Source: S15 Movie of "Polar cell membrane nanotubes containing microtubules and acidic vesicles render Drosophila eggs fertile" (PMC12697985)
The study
The micropyle is the sperm entry channel in the eggshell. During late oogenesis the polar cells, two specialised follicle cells at the centre of the border cell cluster, extend a thin protrusion towards the oocyte. The authors use fly genetics and imaging of cultured egg chambers to study this protrusion and what it does.

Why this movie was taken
It is part of a set following lysosomes in polar cells at different stages; this one is a late stage 13 egg chamber, when the protrusion is fully elongated. Genotype upd-Gal4; UAS LAMP1-GFP; UAS mCD8-mRFP, with no knockdown. upd-Gal4 drives expression in polar cells. Green is LAMP1-GFP, a lysosomal membrane marker. The membrane marker mCD8-mRFP (red) is in the genotype but is not visible in the frames seen. Single panel, live confocal imaging, 100x. Methods give 1.5 min between images; the caption gives a total of 1 hour (the file has 36 frames). No clock is printed. Scale bar 20 µm.

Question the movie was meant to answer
Where is LAMP1-GFP in the polar cells and their protrusion at this stage, and does its distribution change over time?

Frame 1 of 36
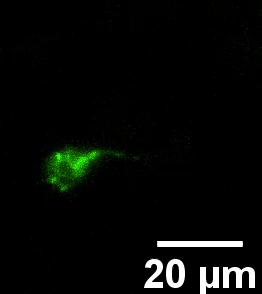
The polar cells have concentrated much of their lysosomal membrane where the cell bodies narrow into the protrusion. LAMP1-GFP is strongest in an elongated patch there, continuing into the neck and then falling to a faint thread that can be followed for roughly 10 µm. Smaller bright clusters sit at the far side of the cell bodies, so lysosomes are not confined to the base. The dimmer area between them is probably nucleus, and the diffuse signal may include LAMP1 in transit through the secretory and endosomal pathways or lysosomes too small to resolve. The two polar cells cannot be separated here.

In the egg chamber, this pair lies at the centre of the border cell cluster, and its protrusion toward the oocyte is associated with the micropyle, the channel sperm will use through the eggshell. At late stage 13 the protrusion is fully elongated; the signal's fading end need not be its tip, since the membrane marker is not visible and the process may leave the focal plane.

In other cells, lysosomes move along microtubules, degrade cargo, and can fuse with the plasma membrane. The movie asks whether this basal pool stays put, enters the protrusion, or redistributes. One frame cannot show direction.

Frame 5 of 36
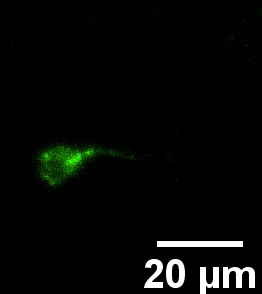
The polar cells keep their main lysosomal pool at the base of the protrusion over these roughly 6 minutes. The LAMP1-GFP patch there and the smaller cluster in the neck persist in the same order, with a slightly clearer gap between them by the end. LAMP1 in the thread stays faint and nearly continuous, with no distinct spot moving along it. Small lysosomes could still be moving unseen, since 1.5 min sampling can miss fast runs.

The cell bodies shift away from the protrusion, and the movement is uneven: the rear cluster moves almost 3 µm, the basal patch less than 2 µm, and the visible end of the thread about 1 µm. Lysosome transport alone would not carry the cell outline too, so this is mostly motion of the cells, possibly with the protrusion held more firmly by its surroundings. Tilt of the cultured egg chamber could look similar.

The rear clusters are dimmer, especially the lower ones; refocusing or bleaching is as likely as dispersal of lysosomes.

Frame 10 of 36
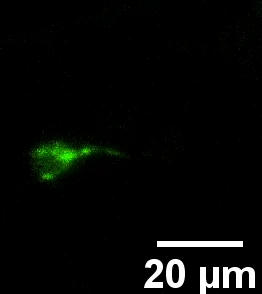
The polar cells still hold most of their lysosomal membrane at the base of the protrusion, while LAMP1 draws back along the thread. Over about 7.5 minutes the visible end of the LAMP1-GFP thread moves roughly 2 µm toward the cell bodies. In a companion view of this same recording that includes the membrane marker, the protrusion's own end moves well under 1 µm. Lysosomal membrane is therefore probably withdrawn from the far thread, not carried back by a shrinking protrusion. The cell bodies shift about 1.4 µm, again more than the protrusion's end, which supports my suggestion that the protrusion is held more firmly. No single spot clearly travels along it.

Lysosomes within the cell bodies appear to be regrouping. The elongated basal patch becomes rounder and brighter, though not smaller. The small spots at one rear corner give way to a single brighter cluster that persists from frame 8 onward, while the other rear cluster spreads into a band toward the base. Lysosomes probably gathered or fused, though a changing focal plane could look similar. The rear recovery makes bleaching an unlikely cause of the earlier dimming. The neck cluster persists, separate from the basal pool.

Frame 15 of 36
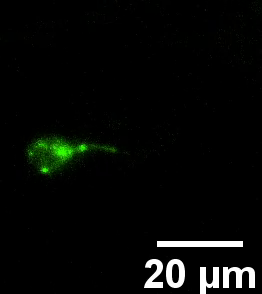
The polar cells now gather LAMP1 into more discrete pools without moving the main ones forward. The neck cluster tightens into a round spot but stays about 4.5 µm from the basal pool. The rear corner cluster tightens too, and the band along the other side of the cell bodies resolves into a rim with small spots around the dim interior, supporting the idea that this is nucleus. Lysosomes may be clustering or fusing, but the simultaneous sharpening also fits the cells coming into better focus.

In the protrusion, the LAMP1 thread becomes more continuous, and from about frame 13 a brighter patch marks its visible end. This patch stays roughly 7 µm beyond the neck spot, with weaker signal beyond it in the last frame. Lysosomes could be held there after delivery, but no carrier is seen arriving, and the thread could simply lie flatter in focus. The cells shift together by 1 to 1.6 µm, which is drift rather than transport.

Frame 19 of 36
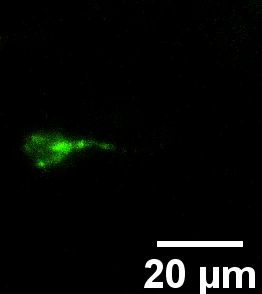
The polar cells move lysosomal membrane back along the protrusion, toward the cell bodies, over these 6 minutes. The distal LAMP1-GFP patch slides from about 7 to 6 µm beyond the neck cluster and brightens slightly. In the companion view of this recording the protrusion's membrane end keeps its distance from the cell bodies, so the protrusion is not shortening. This slow slide fits net retrograde movement, or lysosomes gathering at the near side of the patch. In other cells dynein carries lysosomes toward the cell centre (PMC9452499), but nothing here reports the motor. The neck cluster loses its crisp round shape and is joined to the basal pool by faint signal, yet stays about 4.5 to 5 µm away.

In the cell bodies the pools loosen. From about frame 17 the basal pool stretches back along the protrusion axis, and signal strengthens along the flank leading to the rear corner cluster, which dims. This reversal weakens my earlier suggestion of lysosome fusion, since fused organelles would not readily spread out again. Loose clustering and re-spreading fits better, although softer rear spots also suggest a different depth in focus. The cells and protrusion drift together by roughly 1 to 1.6 µm.

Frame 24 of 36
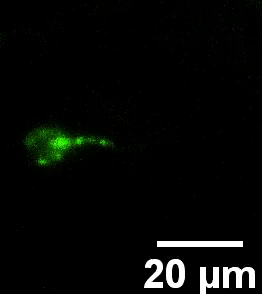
The polar cells concentrate lysosomal membrane at one station in the protrusion. The distal LAMP1-GFP patch stops its backward slide by frame 20, at 5.5 to 6 µm beyond the neck spot, and then brightens by nearly half by frame 24 as it varies between a streak and a compact spot. The membrane marker in the outer protrusion, seen in the companion view of this recording, stays about as bright, so a general change of focus is unlikely to be the cause. Lysosomes are probably held and gathered there, perhaps joined by LAMP1 from the neck side in carriers too small to resolve. The neck spot stays roughly 4 to 4.5 µm from the basal pool.

Most lysosomal membrane is still at the base. The basal pool, which had an arm reaching back along the flank around frame 21, pulls in to a rounder patch. From frame 23 a small separate spot appears on that flank, between the basal pool and its neighbouring rear cluster, while the opposite rear cluster fades into a diffuse rim. This fits loose, reversible clustering of lysosomes, probably moving on microtubules, although a small change in depth could also reveal one spot and blur another. The protrusion and basal pool shift sideways together by 0.5 to 1 µm, which is tissue drift.

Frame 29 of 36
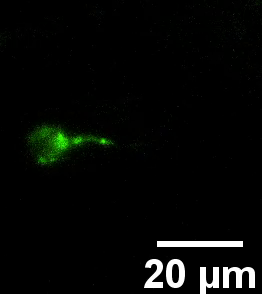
The polar cells rearrange their basal lysosomal pool without moving it into the protrusion. The LAMP1-GFP patch, which lay along the protrusion axis, has from about frame 26 turned across the cells' narrowing front, widening by only about 0.7 µm while it shortens along the axis. Lysosomes probably shift within a loose cluster at the entrance to the neck, though the two cells' pools coming into focus differently could give the same shape. The small flank spot I noted is lost into diffuse signal within a few minutes, so it is weak evidence for a separate cluster; the rear corner cluster persists and ends as a short band.

In the protrusion, the neck spot loosens into a dimmer streak, while the distal patch becomes compact and brighter still by frames 28 to 29. It stays about 6 µm beyond the neck, and no carrier visibly crosses the gap. The thread on either side does not dim as the patch grows, so gathering of neighbouring lysosomes cannot easily account for all of it. In the companion view the outer membrane is about as bright until a small rise in the last frame, so tilt does not explain it well either. Slow, unresolved delivery of LAMP1 from the cell bodies is a reasonable guess.

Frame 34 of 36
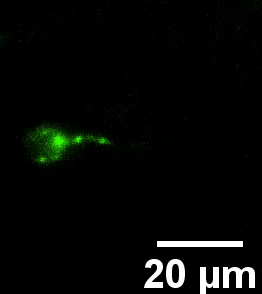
The polar cells draw the basal lysosomal pool together again, while lysosomes in the protrusion hold their stations. The LAMP1-GFP signal turned across the narrowing front becomes a round patch by frame 30, within one 1.5 min interval, and stays compact. This fits loosely clustered lysosomes being pulled together, probably by microtubule motors, but a step this quick could also be a small refocus. A small flank spot is again resolved from frame 30, in the same place as at frame 23, so it is probably a real, separate cluster that is not always resolved. The rear corner band condenses more slowly, becoming a distinct spot only at frames 33 to 34.

In the protrusion, the neck cluster sharpens about 4 to 4.5 µm from the basal pool, and the distal patch flickers between spot and streak about 6 µm beyond it. The patch stops brightening, neither pool advances, and no carrier crosses between them. Very faint speckle continues along the axis, up to about 10 µm past the distal patch. The membrane marker in the companion view of this recording shows the protrusion in focus out to about 11 µm past that patch. The patch is therefore not at the tip, and the outer half of the protrusion holds little LAMP1.

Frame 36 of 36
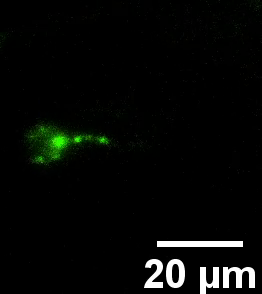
The polar cells end the movie with most of their lysosomal membrane still at the base of the protrusion and two smaller pools held within it. Over these 3 minutes the basal LAMP1-GFP pool stays round and the neck cluster tightens about 4 to 4.5 µm away. The distal patch becomes spot-like about 6 µm beyond that, with a weak clump in the thread between them that does not visibly travel.

In the cell bodies, the rear corner cluster loosens again. The flank spot persists and is slightly clearer in the last frame, so it has now held its place for about 9 minutes, which favours a real cluster over a focus change.

Over roughly 50 minutes, no pool moved toward the oocyte; the distal patch sits about 2 µm nearer the cell bodies than when it first stood out, and is more than twice as bright as at 21 minutes. The protrusion itself, seen by its membrane marker in the companion view, kept its length over that time. At this stage lysosomes are probably retained at set positions inside a finished protrusion, well short of its end. The gain in the patch leaves room for supply from the cell bodies by small, fast or unresolved carriers.

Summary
The polar cells kept their largest lysosomal pool at the base of the protrusion for about 52 min, while LAMP1 inside the protrusion drew back and gathered into two spots. At the start, LAMP1-GFP formed an elongated basal patch, a neck cluster and a faint thread. The thread's LAMP1 end withdrew about 2 µm by 13.5 min. A distal patch stood out from about 16–18 min, some 7 µm beyond the neck. It moved back toward the cell bodies by 1–2 µm until about 28 min, then stayed 5.5–6 µm from the neck and ended more than twice as bright as at 21 min. The neck cluster stayed about 4–5 µm from the basal pool.

The basal pool changed shape by small amounts. It was rounder by 13.5 min, longer along the axis at about 24–30 min, turned across the narrowing front at 37.5–42 min and round from 43.5 min. Loose clustering fits, although refocusing could contribute.

A companion movie (S14) is the same recording with the membrane marker. It shows the protrusion reaching about 11 µm past the distal patch. The cell bodies moved about 7 µm, mostly in the first 27 min, but the membrane end only about 3 µm. Roughly 3 µm is therefore shared drift; beyond that, the cell bodies and the tissue around them moved away from a more firmly held protrusion.

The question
LAMP1-GFP is strongest at the base of the protrusion, with smaller pools at the rear and flank of the cell bodies, in the neck and about midway along the protrusion (frames 1, 10, 19 and 36). The outer half holds only faint speckle, so the bright patch is not at the tip. The distribution does change: the far thread loses LAMP1 (frames 5–10), the distal patch shifts back toward the cells (frames 12–20) and then brightens (frames 20–29). No carrier is seen travelling toward the oocyte. Yet LAMP1 beyond the neck rises about 1.5-fold after frame 15 while the outer membrane signal stays level, so unresolved supply from the cell bodies is possible. One apparent focal plane and 1.5 min sampling leave fast transport and each cell's contribution unresolved.

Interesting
1. The distal patch moves toward the cell bodies while the protrusion keeps its length, then stops. This could reflect dynein-driven return, or lysosomes gathering on the near side. Confidence in the shift is fairly high, low on cause. Faster imaging with dynein or kinesin knockdown would test it.

2. LAMP1 in the protrusion settles into two spots with nearly fixed spacing, and the distal one brightens. In S14 the membrane marker also brightens locally there. The process may be swollen at that point, or the lysosomes may contain the membrane marker. Confidence is fairly high that the spot persists and brightens. Photobleaching it would show whether it is supplied from the cell bodies; high-resolution membrane imaging would show swelling.

3. The outer 11 µm or so of protrusion is in focus in S14 but nearly free of LAMP1. Lysosomes may be excluded there, or may fuse with the plasma membrane and disperse. Moderate confidence in the scarcity, low on cause. A pH-sensitive lysosomal reporter would test fusion, and a microtubule marker would show whether tracks end at the patch.

